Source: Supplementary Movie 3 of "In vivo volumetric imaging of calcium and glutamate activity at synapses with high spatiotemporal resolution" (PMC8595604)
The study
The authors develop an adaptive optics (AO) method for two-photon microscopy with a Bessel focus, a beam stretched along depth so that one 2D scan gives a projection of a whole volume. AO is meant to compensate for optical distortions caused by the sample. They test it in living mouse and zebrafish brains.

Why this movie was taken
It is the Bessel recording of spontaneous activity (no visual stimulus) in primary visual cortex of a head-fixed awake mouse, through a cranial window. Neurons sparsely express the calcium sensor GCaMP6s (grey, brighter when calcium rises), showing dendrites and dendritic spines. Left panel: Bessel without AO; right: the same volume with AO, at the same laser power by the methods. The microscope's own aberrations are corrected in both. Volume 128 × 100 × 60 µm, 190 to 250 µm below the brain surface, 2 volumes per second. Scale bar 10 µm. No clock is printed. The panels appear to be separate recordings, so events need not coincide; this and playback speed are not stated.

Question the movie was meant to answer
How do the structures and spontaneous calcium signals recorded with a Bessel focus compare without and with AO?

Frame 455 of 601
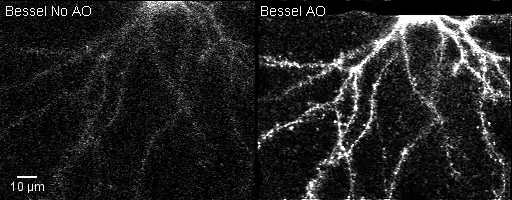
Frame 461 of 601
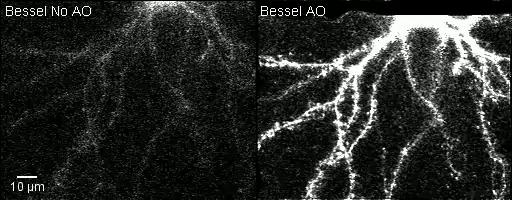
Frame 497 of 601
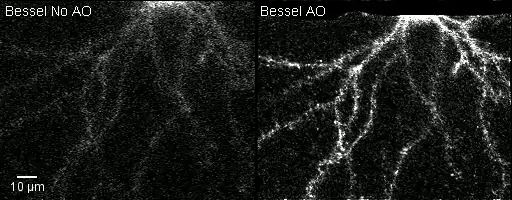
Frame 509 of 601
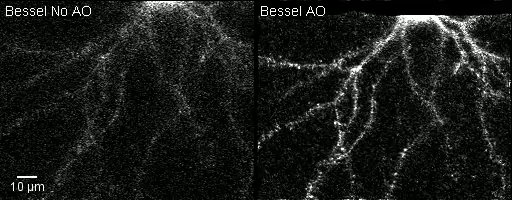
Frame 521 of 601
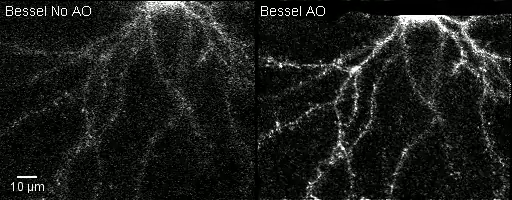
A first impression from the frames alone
Arbor-wide calcium falls for about 10 s to under half its usual level, then the strongest burst follows. Seen: cell body, left, central and right dendrites dim together (frame 446; dark wedge in the kymograph), recover by about frame 455, then saturate near frames 457-459. A spot beside the right-hand shaft stays visible through the fall, which argues against simple loss of light. Inference: much of this neuron's apparent resting GCaMP6s signal is sustained by ongoing firing, so a usual-level baseline would not be a true F0. The fall lasts longer than sensor decay alone would suggest, so firing may have dwindled gradually, perhaps in a cortical down-shift or quiet state followed by a rebound. A slow focus or excitation change is the main alternative.

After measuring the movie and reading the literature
Calcium dips beside bursts: probably a processing artefact
One neuron's displayed glow dips deeply just before and after its strongest burst, but image sharpening (deconvolution) that spreads across time would produce such dips, and the authors' own sharpened traces show similar dips that are much shallower without sharpening.

The dip is plainly in the displayed movie. The arbor falls to 0.31 of its usual level at frame 443 and then bursts to at least 3.9 times it; 148 of 157 puncta on the arbor fall below 0.7. But the decisive tests, undeconvolved frames and spikes, are not available, and what is available points to processing.

The first reader noted only the fall before the burst. A nearly equal trough follows it (0.40 at 477), shallower troughs flank the second burst and follow the first, and all 31 kept frames below 0.8 lie within 28 frames of a burst. Symmetric troughs about 16-18 frames to each side are what deconvolution over time would leave.

The paper shows the likely source. Supplementary Fig. 11 compares this neuron's spine traces with and without Richardson-Lucy deconvolution. The deconvolved AO traces gain broad humps and deep troughs beside events, some near zero, where undeconvolved ones dip little. The model PSF runs along depth in 2 um steps. If that axis was applied to a stack whose third axis is time, a 60 um focus becomes a kernel of about 30 frames. This is my inference; the text does not say so, and the methods say functional analysis used no deconvolution.

Simulated positive-only traces treated this way give troughs of 0.28 at 441 and 0.41 at 481, close to the observed 0.31 at 443 and 0.40 at 477, while constant spots stay at 1.03. AO-panel noise is correlated between frames (0.18, 0.18, 0.16, 0.14); No AO noise is not. Applying the operation to the No AO panel creates almost the same correlations (0.17, 0.14, 0.13, 0.10). The fit is imperfect: I chose kernel and iterations, the small event at 420 and the second-burst troughs come out too strong, and real No AO troughs deepened only to 0.83-0.87.

The persistent spot is real evidence against lost light: 24 spots that do not follow the neuron keep 0.91, against 0.54 in 14 that do, though 6 of 24 fall below 0.7. It is not evidence for calcium, because a spot without bursts gets no trough from the deconvolution either. The dip does not appear in Movie 4 or in the No AO panel.

A smaller true fall remains possible, since undeconvolved spine traces also dip modestly. That tonic firing raises a calcium baseline is already published (PMC7815594). This movie, one neuron with one deep pre-burst trough, should not be used to claim it.

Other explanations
1. True cell-wide calcium fall from a tonic level (about 0.2 as main cause; a smaller real component is quite possible). For: specific to this neuron (11 of 14 coupled spots below 0.7 against 6 of 24 independent), all regions together. But the ringing account predicts the same, because spots without bursts get no trough. Against: 31 of 31 low frames flank bursts, timing symmetric, absent from Movie 4. Missing tests: raw undeconvolved frames, spikes, calcium-insensitive marker.
2. Cortical down-state with rebound (under 0.05). No population, pupil or running record; troughs also follow bursts.
3. Whole-frame gain or laser loss (about 0.03). A 0.45 gain would move independent spots by 8.5 quiet SD. Against my rejection: they do fall slightly (0.86-0.92), and 6 of 24 are below 0.7; far background falls from 13.8 to 10.5. Variance/mean in matched brightness bins also fell in the first trough (8.8-10.3 against 10.6-15.4), less so in the second, which ordinary constant-gain shot noise would not give.
4. Axial or lateral motion (about 0.02): shift 0.2 px or less, 60 um projection.
5. Video compression: No AO dark pixels do not fall in the trough (11.44 to 11.52), although they fall 13% from the burst onward.

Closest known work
PMC8595604 (source, opened): Fig. 11o, same neuron and apparently the same troughs in deconvolved spine traces; it does not discuss them in passages read. 
PMC7815594 (opened, passages): tonic firing raises the calcium baseline and pauses give negative deviations. This is the first reader's idea already in print; it differs in being stimulus-locked nuclear GCaMP6s in zebrafish plus simulation. 
PMC6974354 (opened, passages): arbor-wide correlated GCaMP6s transients in awake V1 layer 5 neurons; no flanking troughs in passages read. 
PMC8060029 (opened, passages): spikes against GCaMP6 in V1; no burst-flanking falls in passages read. 
Left as new: only a caution that these displayed troughs match deconvolution ringing over time. No literature search was made on that artefact.

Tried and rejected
My first draft took the fall as a real calcium fall; Supplementary Fig. 11 and the simulations overturned that. In particular I had argued that block-wise burst gain does not predict trough depth (r = -0.08, 319 blocks), so no temporal filter; the ringing simulation gives r of -0.13 to 0.02 as well, so that test does not discriminate. The absence in the No AO panel and Movie 4 does not exclude it either, since those need not have been deconvolved in the same way. Also dropped: troughs scaling with burst strength (only 3 bursts, first two equal) and the slow-decay argument, since the same operation alters rise and fall times. Movie 3 events of 1.27-1.41x at 43, 81, 287 and 353 have no deep following trough (0.89-0.97). Searches found no report of burst-flanking silence in single V1 neurons, but were limited.

